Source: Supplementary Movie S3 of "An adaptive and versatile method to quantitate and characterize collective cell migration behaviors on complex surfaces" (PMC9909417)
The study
The authors place spheroids of the human breast cancer line MDA-MB-231 on flat glass or on mats of electrospun synthetic (dextran vinyl sulfone) fibers, all coated with type I collagen, film them live, and measure cell movement with automated nuclear tracking.

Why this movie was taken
It demonstrates the tracking step on three surfaces. Left panel, glass; middle, randomly oriented fibers; right, aligned fibers. Each panel shows one spheroid, grown from 1,000 seeded cells over 6 days and left to settle for 2 h before imaging. White/grey is the nuclear dye Hoechst, by epifluorescence. Magenta outlines are nuclei detected by TrackMate; multicolored lines are their tracks. Non-migrating dead cells were erased before tracking. The fibers are imaged separately. Images are 30 min apart for 24 h (49 frames). A scale bar is drawn, but its length is not given in the text available.

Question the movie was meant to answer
How do the positions and tracks of the nuclei change over time on each surface, and do the surfaces differ?

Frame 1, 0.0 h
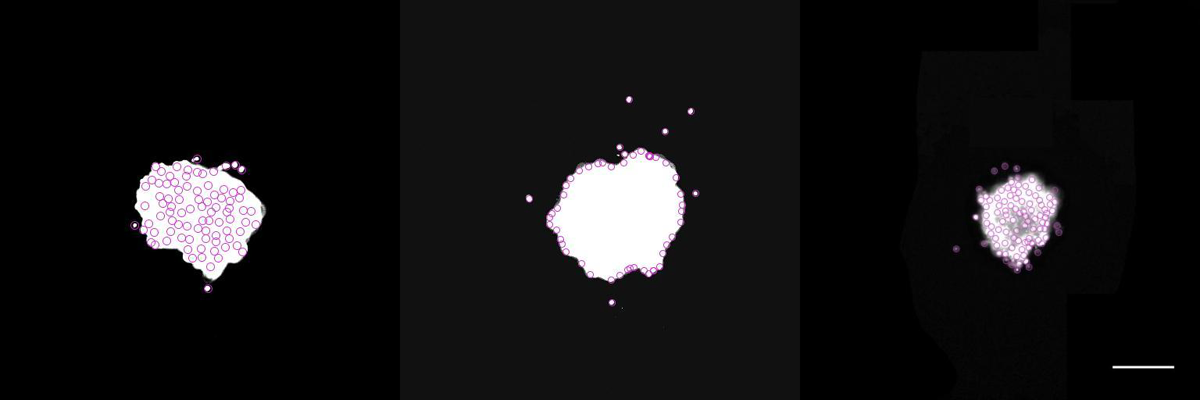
Each spheroid is a ball of MDA-MB-231 cells, a triple-negative breast cancer line known for its mesenchymal character: little E-cadherin, loose cell-cell adhesion and strong motility. Set on a collagen I coat, such cells normally grip it through integrins such as α2β1, extend actin-driven protrusions and pull themselves outward with actomyosin, so the ball gradually disperses. With the same collagen on all three surfaces, the experiment mainly probes topography, although fibers may also differ from glass in stiffness. Flat glass offers no preferred direction, random fibers offer many local ones, and aligned fibers offer a shared axis that could steer cells by contact guidance. Hoechst shows only nuclei, so protrusions and adhesions must be inferred.

Two hours after seeding, all three spheroids are still compact, but they differ in size: roughly 430 µm across on random fibers, 400 µm on glass and 320 µm on aligned fibers. Nearly all their cells remain in the mass. A few nuclei sit at the rim or just outside on glass and aligned fibers, and several lie farther off on random fibers. On aligned fibers, three more already lie 100-170 µm beyond one pole in the companion recording without erasing. All these may be early leavers or cells shed during transfer; one frame cannot distinguish them. No outward streaming is evident yet. Stacked nuclei saturate the Hoechst signal in the glass and random-fiber cores, so detections there do not give reliable cell counts.

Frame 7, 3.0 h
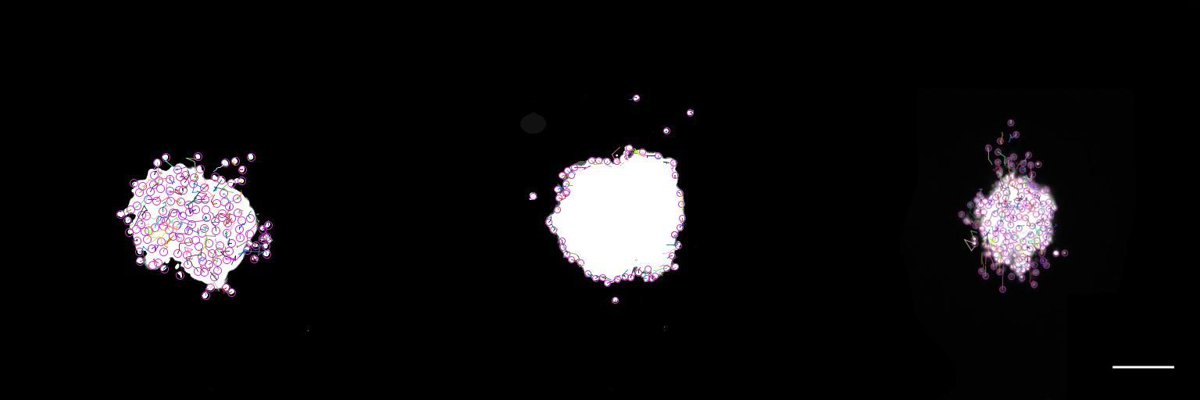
Cells have begun leaving the spheroids on glass and aligned fibers, and the surfaces already differ. On glass, nuclei emerge from about 1 h and the rim turns ragged by 3 h, with escapees on several sides, especially one flank. They remain close to the mass, as expected if rim cells are spreading and gaining traction without a shared direction.

On aligned fibers, nuclei extend mainly from two opposite poles, farther at one, with fewer at the sides. This fits contact guidance, in which fibers bias protrusions and adhesions along their axis; the companion phase-contrast recording of this spheroid shows fibers running pole to pole. The three farthest nuclei were already outside at 0 h, hidden only by erasing, and they barely advance: one even slips about 30 µm back toward the mass. The growing column behind them is therefore the real evidence of migration.

The random-fiber spheroid stays compact, with only slight roughening. Its outlying nuclei hardly move, favoring shed cells over active early leavers. Tracks crossing the saturated glass core may be linking errors, so they do not establish internal cell movement.

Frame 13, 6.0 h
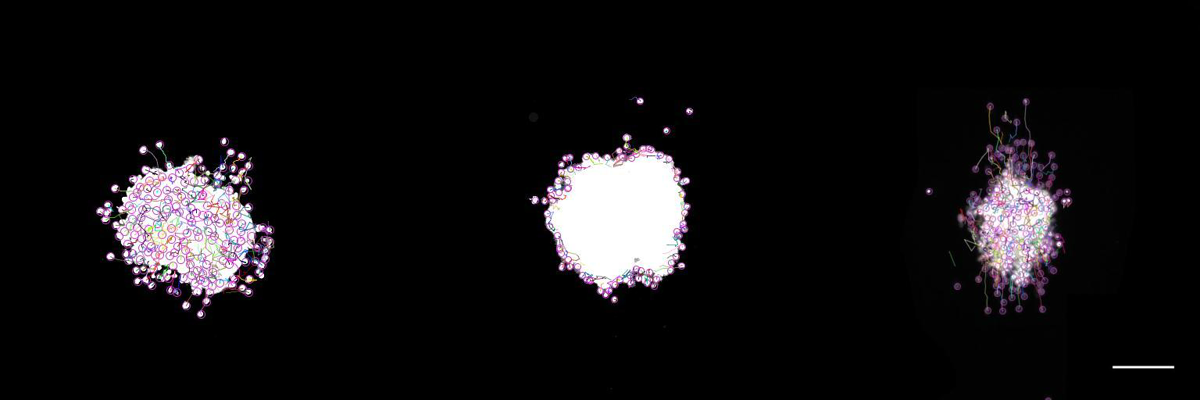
Directed outgrowth on aligned fibers is now clear: cells stream from both poles, and the leading nuclei leave long, nearly straight, parallel tracks. Fresh migrants have overtaken the slow early outliers at the farther pole, while a row of nuclei advances at the opposite one. The flanks barely widen, strengthening the case for contact guidance: fibers probably keep protrusions and adhesions aligned, so cells turn less. Even a flank cell obeys the axis: it peels off at about 4.5 h and then travels beside the mass toward the opposite pole at roughly 130 µm/h, so fast that its track breaks into pieces. Another isolated nucleus, seen beyond that flank only at 6 h, is probably a drifting cell.

On glass, cells now leave around most of the rim, with shorter tracks. Some move outward, but those on the early-leaving flank wander near the mass, suggesting traction without lasting direction.

Random-fiber cells are only starting to disperse: the rim grows knobbly, with few nuclei separating. Competing fiber directions could slow escape, but this mass also differs in size and saturation. Three hours is too short for proliferation to explain much of the spread.

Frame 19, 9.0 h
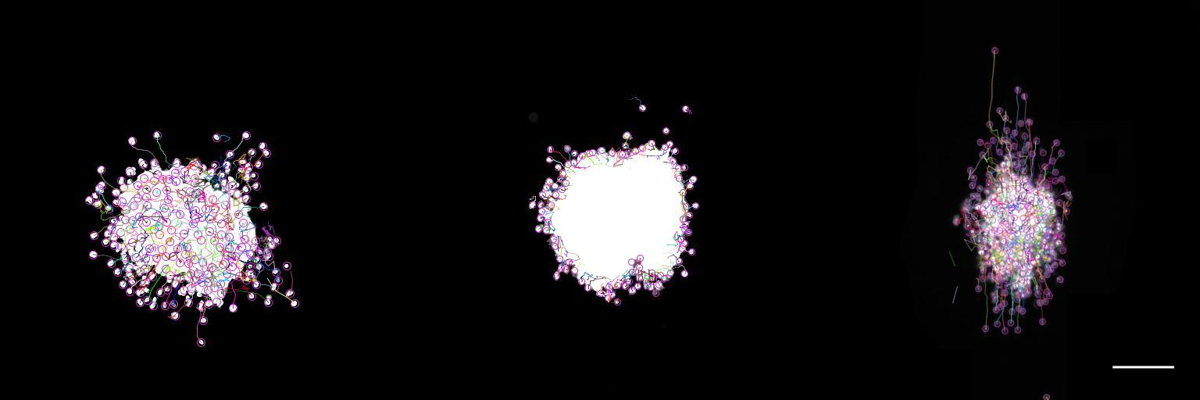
Cells continue to leave all three spheroids, but they use their motility differently. On aligned fibers, dispersal remains strongly polarized: the leading cell at the farther pole runs nearly straight, mostly between 6.5 and 7.5 h when it covers about 100 µm, then slows. At the opposite pole the front stalls after about 7.5 h while more nuclei draw level. Fibers thus seem to set the axis more than the speed, perhaps as adhesions build and release in bouts. The isolated flank cell keeps running along the axis and reaches the field edge by 8.5 h. Its nucleus is missing at 7.5 and 8 h, but the companion phase recording still shows its elongated body between the fibers, so it is a guided migrant that only dropped out of the nuclear image.

On glass, more cells crawl out around the rim, especially the lower half. On the early-leaving flank, several cells that had lingered now break outward while neighbors stay tangled. Some paths are fairly straight, but others curve and one hooks back, so individual cells can persist without a shared axis.

The random-fiber mass gains only a thicker fringe. Its cells may be gripping and reorienting locally, but the saturated core hides any internal rearrangement.

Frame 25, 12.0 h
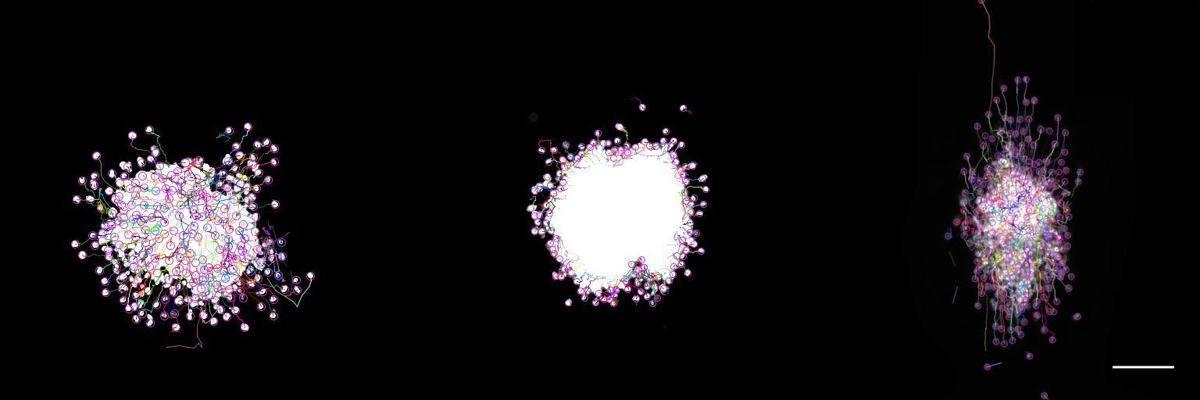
The aligned-fiber cells keep following the shared axis, now with visible lapses. The leading cell advances in bouts, with a brief stall around 10 h and a run of about 90 µm from 11 to 12 h that takes it to the field edge. Its sideways jogs could be shifts between neighboring fibers. Behind it, the front creeps forward and fills in, while the flanks widen modestly, so guidance is a bias rather than strict confinement. At the opposite pole, the stalled leader starts moving again after about 10.5 h and gains roughly 95 µm straight along the axis. Its last sideways link is a tracking error that borrows a second nucleus present only at 11.5 h. A nucleus that appears ahead of that front at 10 h belongs to a rounded, phase-bright cell, so it probably did not crawl there.

Glass cells show the contrast at the single-cell level: one leader makes a V-shaped turn, and another veers sharply sideways before its nucleus drops out at 12 h. The fringe still thickens all around, and small gaps open near the rim, consistent with weak cohesion.

Random-fiber cells add a denser, knobbly fringe and a few short escapes, while the saturated core changes little. One cell near a corner traces a boxy loop, moving out, swinging sideways and coming back, as might happen where fibers offer several directions.

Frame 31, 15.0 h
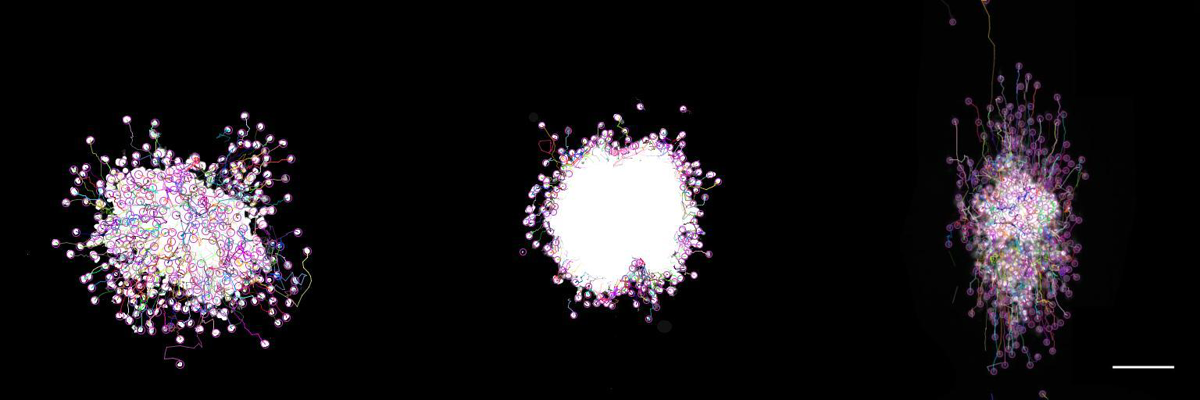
Glass cells keep peeling off the spheroid, and the loosening rim suggests weak junctions yielding to traction. Gaps widen on the upper flank, and nuclei spread farther on nearly every side. A lower-edge cell runs almost straight outward, while the leader that made the V-turn now skirts the mass instead of escaping. The lower cell that had veered sideways is visible again from 12.5 h, then turns outward and curves back across its former heading. Such turns probably reflect competing protrusions on a surface with no preferred direction.

On aligned fibers, the front at the farther pole creeps ahead, while the opposite pole gains more ground and fills with nuclei; its leader keeps running along the axis, about 85 µm from 12 to 13 h, and reaches the field edge by 13.5 h. One flank track sidesteps, then runs along the axis, suggesting capture by fibers if its linking is correct. Another nucleus enters from beyond the field around 13 h and moves inward. It is not the farther pole's leader returning, because that cell still sits at the field edge; its origin is unknown.

Random-fiber cells lengthen a few escapes, but the core boundary barely moves and the isolated nuclei remain nearly still.

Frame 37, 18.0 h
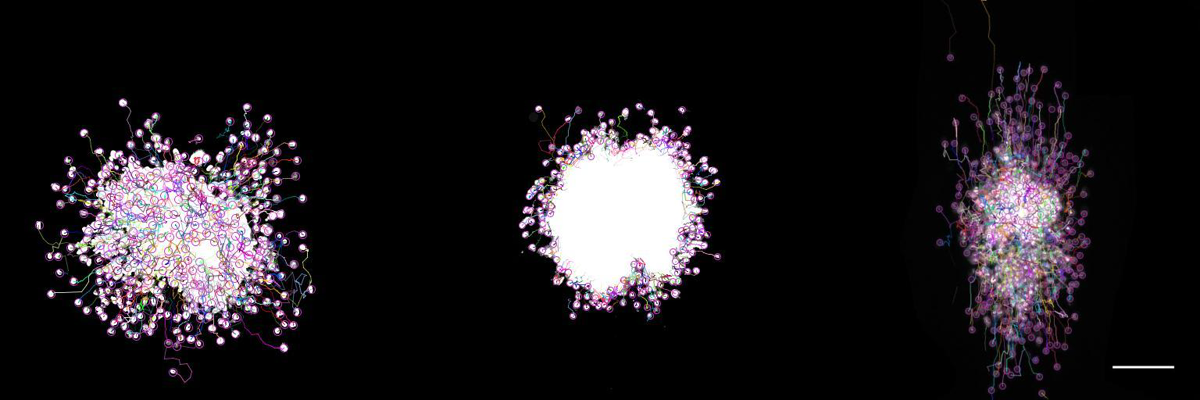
Aligned-fiber cells now show that the mat sets an axis but not a direction along it. The opposite pole keeps advancing, and several nuclei near the field edge, reaching about as far as the initially farther pole, whose front barely moves. The track ending at the field edge ahead of them is the trail of the leader that ran out of view. At the farther pole, by contrast, tracks that extend past their nuclei mark a true retreat: the foremost cell backs up about 40 µm between 16 and 17.5 h. The nucleus that entered from outside glides steadily inward, roughly parallel to the outgrowth but opposite to it. Fibers probably align protrusions at both cell ends, leaving internal polarity to choose between them.

Glass cells still move outward in many directions. The lower-edge runner keeps going but slows, another cell curls back at its tip, and the leader on the left flank bends alongside the mass. More gaps open around the rim, as expected when neighbors pull apart.

Random-fiber cells add only a few short escapes; most of the rim and the saturated core change little.

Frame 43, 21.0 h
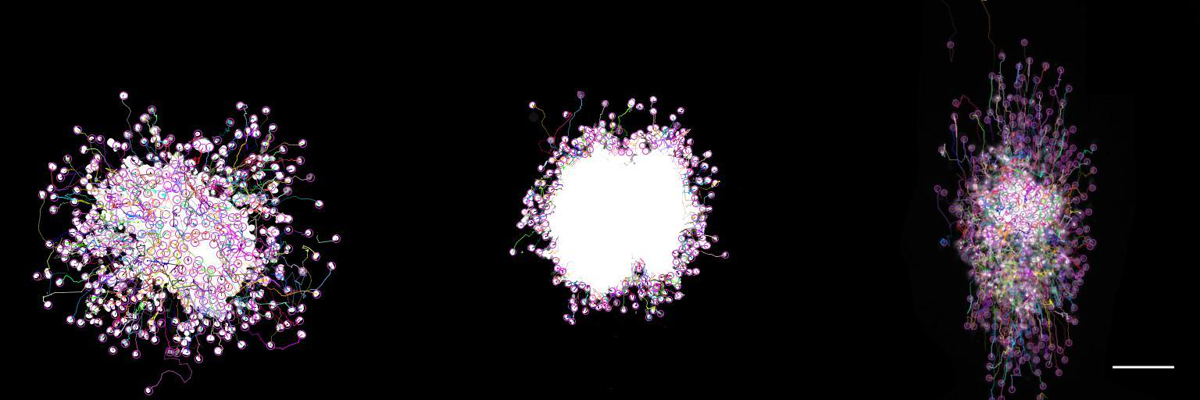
Aligned-fiber cells now show reversal along the shared axis. The nucleus that had entered from outside stops moving inward at about 18.5 h, then from about 19 h backs up some 50 µm almost along its own path. Its front and rear probably swapped, a natural switch for a cell held to one line. The front at the initially farther pole, nearly stationary earlier, advances again, mostly after 19 h, so its stall was a pause rather than lost motility. At the opposite pole nuclei remain near the field edge, where departures could hide further progress.

Glass cells change heading more freely. The cell that had curled back now heads outward again, the lower-edge runner bends sideways along the rim, and the left-flank leader keeps skirting the mass. Meanwhile two leaders on the right flank push well outward, and gaps in the lower rim widen.

Random-fiber cells lengthen several short escapes, notably on the upper rim and left flank, but the saturated core does not shrink, so dispersal still lags.

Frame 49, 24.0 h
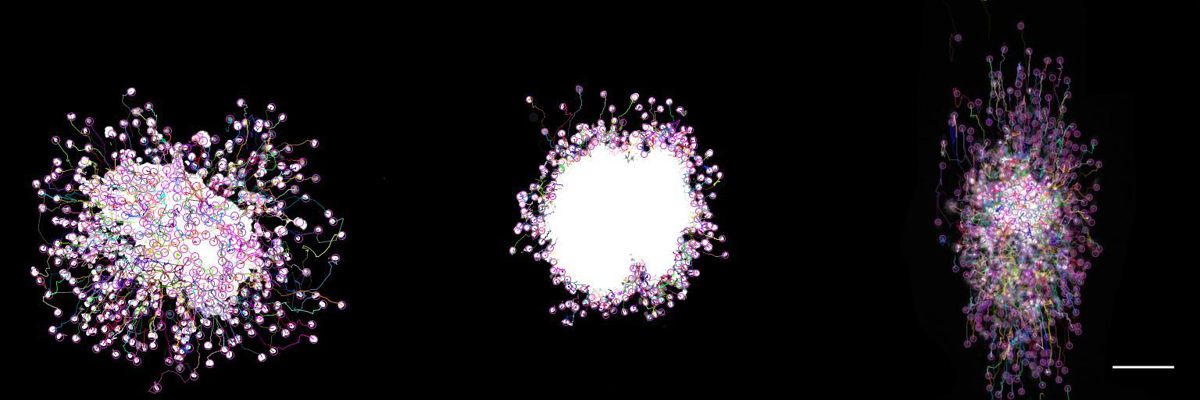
By 24 h, the cells show three dispersal patterns. On aligned fibers they still travel along the shared axis in bouts: the leader at the initially farther pole advances until about 23 h, then pauses. The nucleus that reversed creeps outward until about 22.5 h, then stops and slips slightly inward and sideways, so its new direction does not last either. One flank track repeatedly shuttles along the axis, perhaps through polarity switching, though swapped identities between neighboring nuclei could look the same.

Glass cells extend the fringe on several sides, especially the right and lower flanks, while the lower-edge runner barely progresses. A right-flank leader moves along the rim until about 22 h, then seems to double back, while the leader that skirted the mass after its V-turn heads outward again. Both fit unstable polarity on a surface without guidance.

Random-fiber cells gain little; several escapees nearly stall and the saturated core holds its outline. Competing adhesions in several directions may hinder escape, but with one spheroid per surface and differing masses, topography is not proven as the cause. Division could add nuclei over 24 h, but cannot explain the long oriented tracks.

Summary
MDA-MB-231 cells leave a weakly cohesive spheroid by gripping collagen and pulling themselves outward, presumably through integrins and actomyosin. The surface appears to shape where that motility takes them. At 0 h nearly all cells sat in compact masses. By 3 h cells were emerging on glass and from two poles on aligned fibers, while the random-fiber spheroid had only roughened.

By 6 h aligned-fiber cells left long, parallel tracks, as contact guidance predicts. One flank cell ran along the axis at roughly 130 µm/h and left the field by about 9 h. Others advanced in bouts: leaders reached the field edge at one pole at 12 h and at the other by 13.5 h. One nucleus that entered from outside reversed near 19 h. By 24 h the outermost nuclei lay about 500-550 µm from the original center along the axis but only 215-240 µm across it, so guidance was a strong bias, not confinement.

Glass cells spread around most of the rim, turned often, and opened gaps between neighbors from about 12 h. Random-fiber cells built a knobbly fringe with short escapes, and their saturated core broadened slightly but kept most of its outline through 24 h.

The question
The movie answers this partly. Nuclei spread outward on all three surfaces, but differently: widely and in many directions on glass, mainly along one axis on aligned fibers, and only a short way on random fibers. The aligned axis is visible by 3 h and clear at 6 h; 12, 18 and 24 h show all three patterns. The directional contrast between glass and aligned fibers is convincing, and although this movie hides the fibers, a companion phase recording of the same spheroid shows them running along the outgrowth axis. In other work, MDA-MB-231 and other breast cells also traveled farther on aligned than on random nanofibers [PMC4236463]. The lag on random fibers is visible, but its cause is not established: there is one spheroid per surface, and the masses differ in size and density. Random-fiber cells gained about as much ground on each side as aligned-fiber cells did across their axis. Saturated cores make cell counts and internal tracks unreliable, erasing removed some living nuclei, and cells near the field edge may be missed.

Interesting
Aligned-fiber cells can reverse. The nucleus from outside moved inward, stopped, then backed out along nearly the same line until about 22.5 h, suggesting a front-rear polarity swap. I am fairly sure of this reversal, less so of the shuttling flank track, where identities may swap. Sparse labeling with a Rac or RhoA activity sensor would test it.

Several glass leaders skirt the spheroid instead of escaping, such as a left-flank cell from about 17 h and a right-flank cell until about 22 h. This could be random turning, or attraction to the mass through secreted cues or contacts. Confidence is low. Compare headings with a persistent random walk, then with chemokine receptors blocked.

The random-fiber spheroid has opposing notches at 0 h, and the lower one persists as a cleft containing separate nuclei at 24 h. It could be a seam between fused aggregates, or a place where cells loosen first. This is a guess; confocal imaging of two-color aggregates during spheroid formation would help.

